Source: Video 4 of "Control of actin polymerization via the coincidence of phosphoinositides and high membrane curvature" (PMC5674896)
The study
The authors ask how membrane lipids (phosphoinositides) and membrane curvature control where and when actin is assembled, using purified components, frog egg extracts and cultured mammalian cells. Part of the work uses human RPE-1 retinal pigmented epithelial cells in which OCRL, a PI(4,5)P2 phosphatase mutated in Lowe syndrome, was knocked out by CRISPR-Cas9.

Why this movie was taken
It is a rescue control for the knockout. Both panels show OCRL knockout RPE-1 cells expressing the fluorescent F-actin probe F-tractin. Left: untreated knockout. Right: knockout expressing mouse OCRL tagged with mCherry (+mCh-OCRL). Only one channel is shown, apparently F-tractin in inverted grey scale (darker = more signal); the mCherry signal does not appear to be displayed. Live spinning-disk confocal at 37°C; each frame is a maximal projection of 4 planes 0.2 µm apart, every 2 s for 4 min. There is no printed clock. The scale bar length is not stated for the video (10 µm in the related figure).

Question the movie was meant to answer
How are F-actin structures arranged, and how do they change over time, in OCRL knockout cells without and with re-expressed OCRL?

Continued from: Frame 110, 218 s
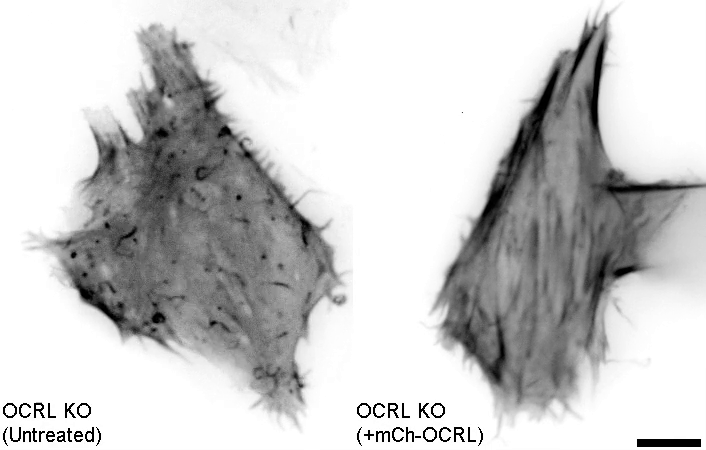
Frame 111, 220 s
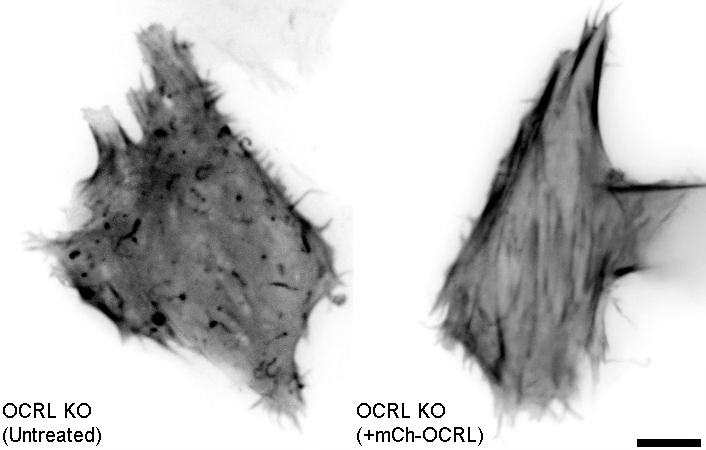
In the untreated knockout cell, the comet at the base of the side extension is in a strongly one-sided phase of assembly. Its thick, dense front advances another 1-1.5 µm in 2 s toward the mid-body (if the bar is 10 µm), while the loop it escaped is now only a faint trace. The comet at the opposite margin also remains dense and lengthens slightly along the cortex.

Many spots and tails darken together, so the shared thinning at 218 s was a passing dip. The cortical mass is as large as before, and the tail beside it lengthens, as if a comet is leaving. The round mass looks solid again, but its signal is now at the dark limit of the display, so a hollow core could be hidden. By contrast, the C-shaped comet below the upper spiny edge stays thin and has lost most of its straight tail, suggesting that disassembly is winning there.

The cell with restored OCRL keeps its stress fibres and shows no evident comets.

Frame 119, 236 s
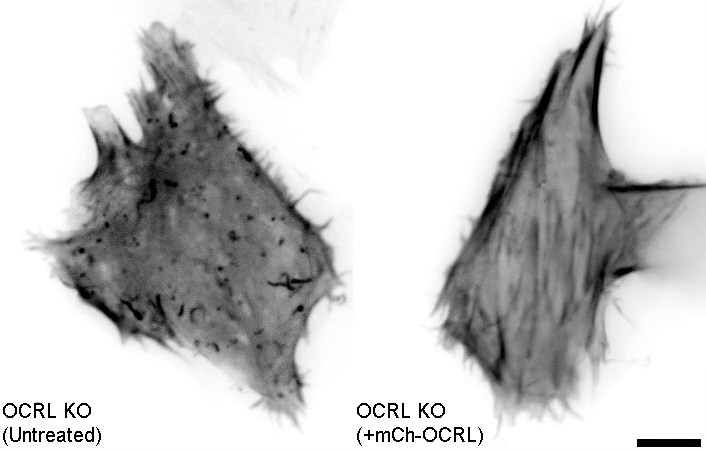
In the untreated knockout cell, a stationary, swollen site becomes a propelled comet. The round mass near the lower edge shows a clear pale centre by 226 s and opens on one side by 228-230 s. Its dense side then drives inward as one straight comet about 4 µm long by 236 s (if the bar is 10 µm), leaving a fading ring behind. Actin shells around beads coated with nucleators break open in this way (PMC2738636), but a tightly coiled comet unwinding could look the same. A separate comet runs beside it from the cortical mass.

The comet from the base of the side extension travels toward the upper body at roughly 0.5 µm/s, turning sharply aside at 228-230 s and back on course by 232-234 s. Near the lower corner, curved tails form a wide loop by 228-230 s, which fades as nucleation ends. At the opposite margin, the cortical comet runs along the edge for about 7 µm in 12 s, then turns inward at the corner by 232 s, so its old tail thins along the cortex while its dense front crosses a neighbour by 236 s.

The cell with restored OCRL keeps its stress fibres and shows no evident comets.

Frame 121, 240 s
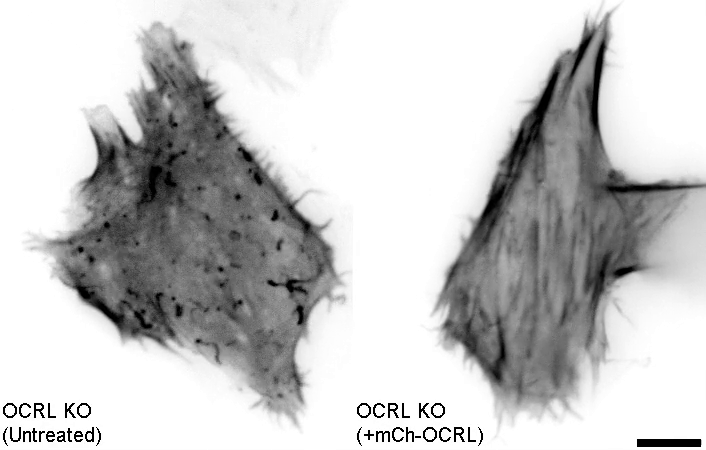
In the untreated knockout cell, compact actin sites are still becoming propelled comets as the recording ends. Near the margin opposite the side extension, a round spot lengthens by 238 s and becomes a thick comet about 2-3 µm long by 240 s (if the bar is 10 µm). Two spots farther up draw out alongside it, so one-sided assembly probably took over at each, although tilting comets would look similar. A mid-body spot takes another course: it opens into a pale-centred ring about 2 µm wide and fades without a tail, as if actin around a core disassembled before breaking symmetry. The wide loop in the lower body has almost gone.

The cell with restored OCRL keeps its stress fibres and shows no evident comets. Over 4 min the contrast therefore supports rescue of ectopic assembly, although this is one cell each and PI(4,5)P2, N-WASP and vesicles remain unseen.

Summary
OCRL normally removes PI(4,5)P2 from endocytic membranes, which helps confine N-WASP- and Arp2/3-driven actin assembly to a brief burst. Without it, the knockout cell assembles ectopic F-actin throughout the movie. Spots and tails are present at 0 s, and by 8 s advancing dense heads identify many as comets. They move at about 0.5-0.6 µm/s (if the bar is 10 µm), leaving stationary tails that fade within about 10-15 s.

Each site behaves independently. A spot left by one comet launches two more at 12-18 s, one complete cycle runs from 40 to 58 s, and a ring breaks symmetry at 96-102 s. Comets turn, coil, escape, stall and restart, and cross one another (108-130 s, 182-202 s). New ones replace spent ones until 240 s, and their F-actin covers least of the cell at 60-80 s and nearly twice as much at 160-180 s. The cortex deflects some comets and guides others. A stationary spot swells into a mass by 212 s, which opens into a comet by 236 s.

The cell re-expressing OCRL keeps its parallel stress fibres and edge bundles throughout, with only slow remodelling and no evident comets.

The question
The untreated knockout cell arranges much of its visible F-actin as scattered spots and moving comets, which turn over within seconds (0, 58, 156, 208 and 240 s; motion is clearest at 8, 102, 138 and 236 s). The cell with restored OCRL instead holds stable stress fibres, edge bundles and spikes in the same frames. Transient F-actin covers about 5% of the knockout cell's interior at any moment, but about 0.3% of the restored cell's.

The movie answers the descriptive question clearly for these two cells, but supports rescue only partly. It shows one cell per condition, no wild-type cell and no mCherry signal. The paper's Video 3 helps, because a control RPE cell there has stress fibres and no evident comets while another knockout cell has comets. In patient fibroblasts, active OCRL removes comets but a catalytically dead form does not (PMC4358339). This movie itself cannot show that PI(4,5)P2, N-WASP or vesicles cause the comets, and the stress-fibre difference may be cell-to-cell variation.

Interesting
1. Some nucleation sites outlive their filaments. One comet can be followed for about 40 s (106-146 s), and stalled sites start again (8-14 s, 180-184 s, 208-210 s). Activators may persist on one vesicle while their activity fluctuates. Confidence is moderate, because comets cross and two sites can share one spot. Imaging N-WASP, a PI(4,5)P2 probe and a clathrin or SNX9 marker with F-tractin would test this.

2. Comets coil and escape, and a pale-centred mass opens into a comet (226-236 s). This suggests symmetry breaking of an actin shell and a shifting off-centre push. Confidence is high for coiling, low for the shell. Fast volumetric imaging with a vesicle marker, and altering Arp2/3 or capping protein, could separate shells from tight coils.

3. The knockout cell's upper end loses about 30% of its area by 240 s, mostly after 60 s, and its lower end about 15%, while the restored cell's outline shrinks only about 4%. The knockout's total area falls by a similar 3%, so the retraction is local. Comets might compete with the cell edge for actin or Arp2/3, but ordinary retraction or light stress is equally likely. Confidence in a link is low. Edge tracking in many cells, with and without N-WASP depletion, would test it.

